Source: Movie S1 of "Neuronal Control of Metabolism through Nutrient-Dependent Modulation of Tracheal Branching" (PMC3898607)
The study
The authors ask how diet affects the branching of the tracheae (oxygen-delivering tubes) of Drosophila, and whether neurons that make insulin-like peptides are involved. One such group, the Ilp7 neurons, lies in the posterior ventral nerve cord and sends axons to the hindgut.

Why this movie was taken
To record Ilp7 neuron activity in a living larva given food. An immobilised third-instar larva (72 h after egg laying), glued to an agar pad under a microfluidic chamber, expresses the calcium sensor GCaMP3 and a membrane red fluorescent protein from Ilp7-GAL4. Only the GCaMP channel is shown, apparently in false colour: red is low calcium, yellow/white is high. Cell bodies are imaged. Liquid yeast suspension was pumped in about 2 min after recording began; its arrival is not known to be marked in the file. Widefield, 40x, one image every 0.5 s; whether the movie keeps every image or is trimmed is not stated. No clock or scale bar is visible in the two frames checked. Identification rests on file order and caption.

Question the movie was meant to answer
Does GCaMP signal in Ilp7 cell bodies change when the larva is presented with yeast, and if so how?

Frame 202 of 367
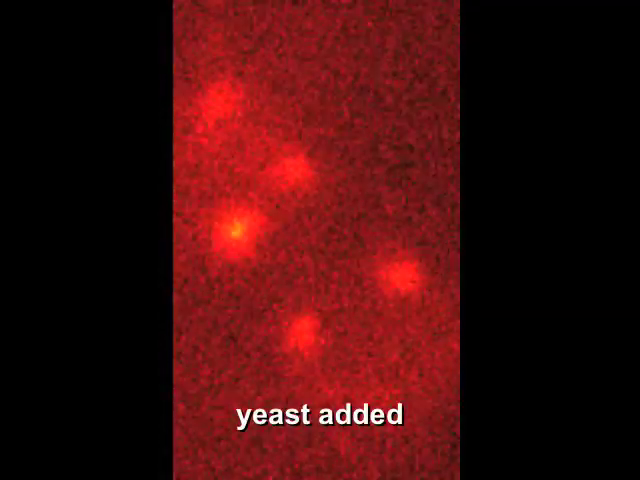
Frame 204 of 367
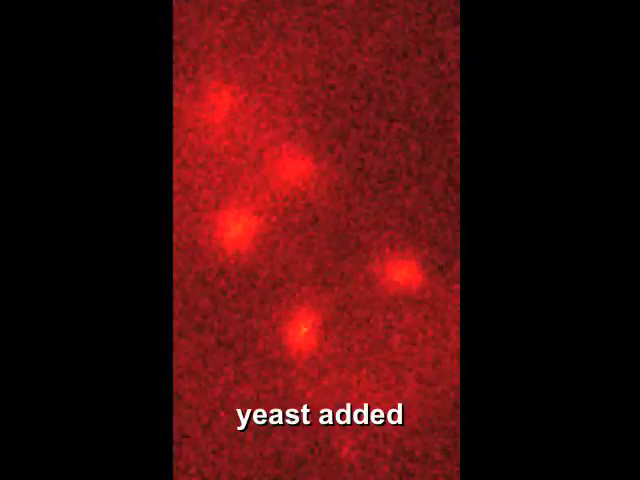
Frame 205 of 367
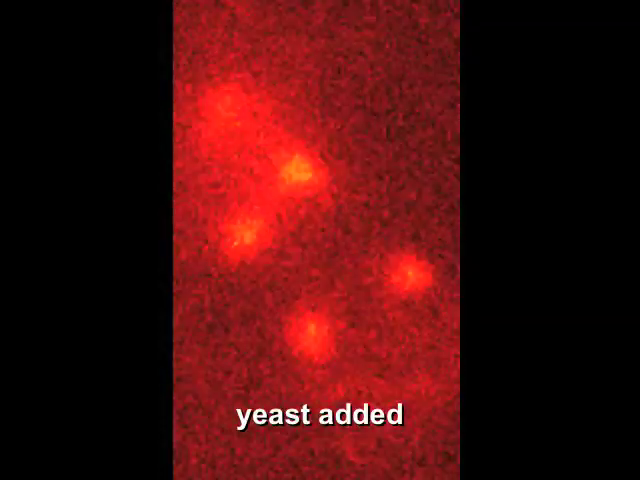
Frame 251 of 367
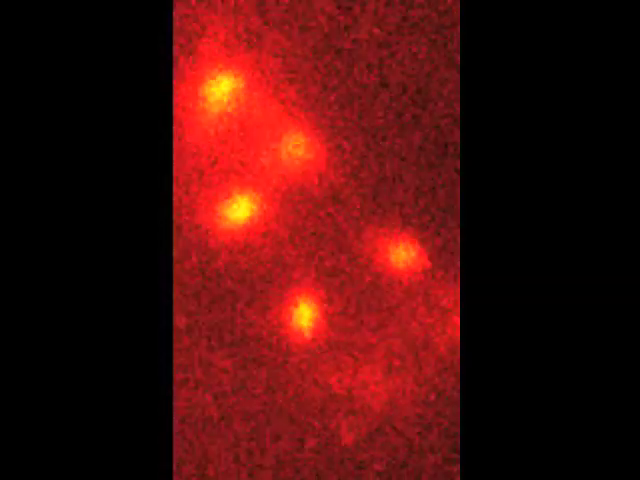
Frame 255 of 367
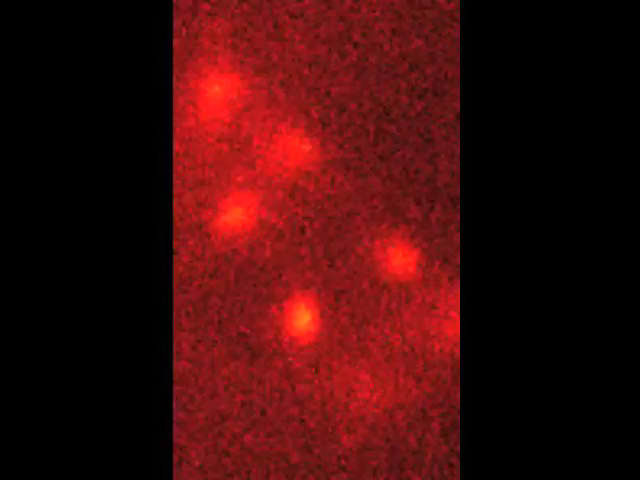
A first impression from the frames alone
Food-associated recruitment of two nearly silent cells, with a long calcium plateau. Seen: these cells barely change during even the strongest pre-food bouts (123, 147). They join at about 196, are high by 210, and stay raised for tens of seconds, one until about 279, before falling back. Inference: the response to yeast is mainly recruitment and persistence, because the neighbouring pair was already strong before food. Threshold-like gating of a subset of Ilp7 neurons would fit. Mechanical flow, or a focus change after fluid entry, is not excluded.

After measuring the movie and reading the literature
Quiet neurons join a sustained response to yeast
In one larva, two of five filmed Ilp7 neurons that had been nearly silent rose when yeast arrived and stayed partly raised while the other three pulsed, a sustained "tonic" response of a subset that the source paper already names and plots.

What cannot be tested comes first. The red channel, a buffer-only control and a longer pre-food recording are not in the files, and there is one larva given yeast. The mechanism proposed, threshold gating, is therefore untested, and its simplest prediction failed: all five cells began to rise together at frames 188-190.

The observation itself holds. Ilp7 neurons are insulin-like-peptide cells in the larval nerve cord. I tracked the five visible somata, correcting for movement and background. Two of the five, the right and bottom cells, hardly changed before food while T2 and T3 of the trio pulsed strongly. After food they reached 2.4 and 3.3 times their pre-food maximum. From about frame 210 they fell only to 0.77-0.81 of peak in the trough where the trio fell to 0.31-0.37. The bottom cell last exceeded half-maximum at frame 278, near the reported 279.

Several measurements narrow this. The first trough was deep in all five cells, so the plateau is a rippled decay starting around 210, and it has sunk to about half by the fourth trough. T1, counted with the active trio, also doubled. The display clips: T3's centre was already 84% clipped in green before food, so the claim that the trio gained little is partly a display limit. The quiet cells drifted upward slowly before food. Light and display steps at 187 and 342 were subtracted. The cells did not sharpen, and they stayed bright when the trio dimmed at 220.

The paper already contains the result. The legend of Figure S6A says most neurons increase spiking while a subset responds more tonically. Its lowest trace is flat before yeast and sustained afterwards. Digitised by eye, it matches the bottom cell at r=0.96, but only at the fitted timing. With timing fixed, the neighbouring published trace matches the trio before food at high-pass r 0.69-0.88, against at most 0.31 for shifted copies. That makes it very likely that the authors plotted this larva; which cell each trace shows is less sure. Their traces are divided by the red membrane signal, the control the first reader wanted. They report no sucrose response, as data not shown.

So persistence belongs to two of five cells here, and the others mainly pulse. Common drive with slower decay explains it as well as gating does. In the hypoxia movie the two cells set apart were not silent and were no more sustained than the rest. PMC8353279, the nearest other paper opened, counts active cells in fixed brains on different diets. Only the grouping of the two sustained cells in one larva is unreported, and that is weak.

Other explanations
1. Same drive, different read-out: the pair shares the rhythm (post-food R-B r=0.92; with T1 and T3 0.6-0.73, with T2 only 0.32-0.36), and slower calcium decay or fused pulses make a plateau. About 45%, compatible with the best explanation and not separable from gating here.
2. Mechanical or flow response rather than yeast: about 15% as contributor. For: no buffer-only trace is shown. Against: authors report no response to 9% sucrose, data not shown, and none in Va neurons (Fig 5A).
3. Focus or motion after fluid entry: about 5%. For: background step at 187, B's width changes. Against: cells do not sharpen and the RFP-normalised published trace keeps the shape.
4. Display clipping or light step: about 3% as full cause of the plateau; it does inflate the contrast in gain between pair and T2/T3.
5. Scattered light from the trio: rejected, since at 220 R and B stay at 279 and 322 while the trio is near 200.

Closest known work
PMC3898607 (source; passages and figures opened): same cells, stimulus and result; position of the tonic cells is not given. What is left as new is only that in this one larva the 2 sustained cells sit together apart from the 3 pulsing ones.
PMC8353279 (passages opened): nearest other paper; counts the percentage of dIlp7 neurons GCaMP-positive in fixed brains on yeast versus corn food, so recruitment per cell; differs in chronic diet, fixed tissue, no dynamics.
PMC11893105 and PMC11327148 (not opened; abstracts only): activity modulation of brain insulin cells, and heterogeneous excitability of another efferent group; leads only.

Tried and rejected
Later onset in the quiet cells. Scattered light. Sharper focus. Light step at 187 as cause. Plateau by position in the hypoxia movie. Purple, teal, green and orange S6A traces matched to this movie as negative control: high-pass r at most 0.55, though some raw r reach 0.88, because any decaying response correlates. Naming the red trace as T1: withdrawn, T2 fits better before food. Eight literature searches found no direct report of activity subtypes among Ilp7 neurons; the index covers open papers only.

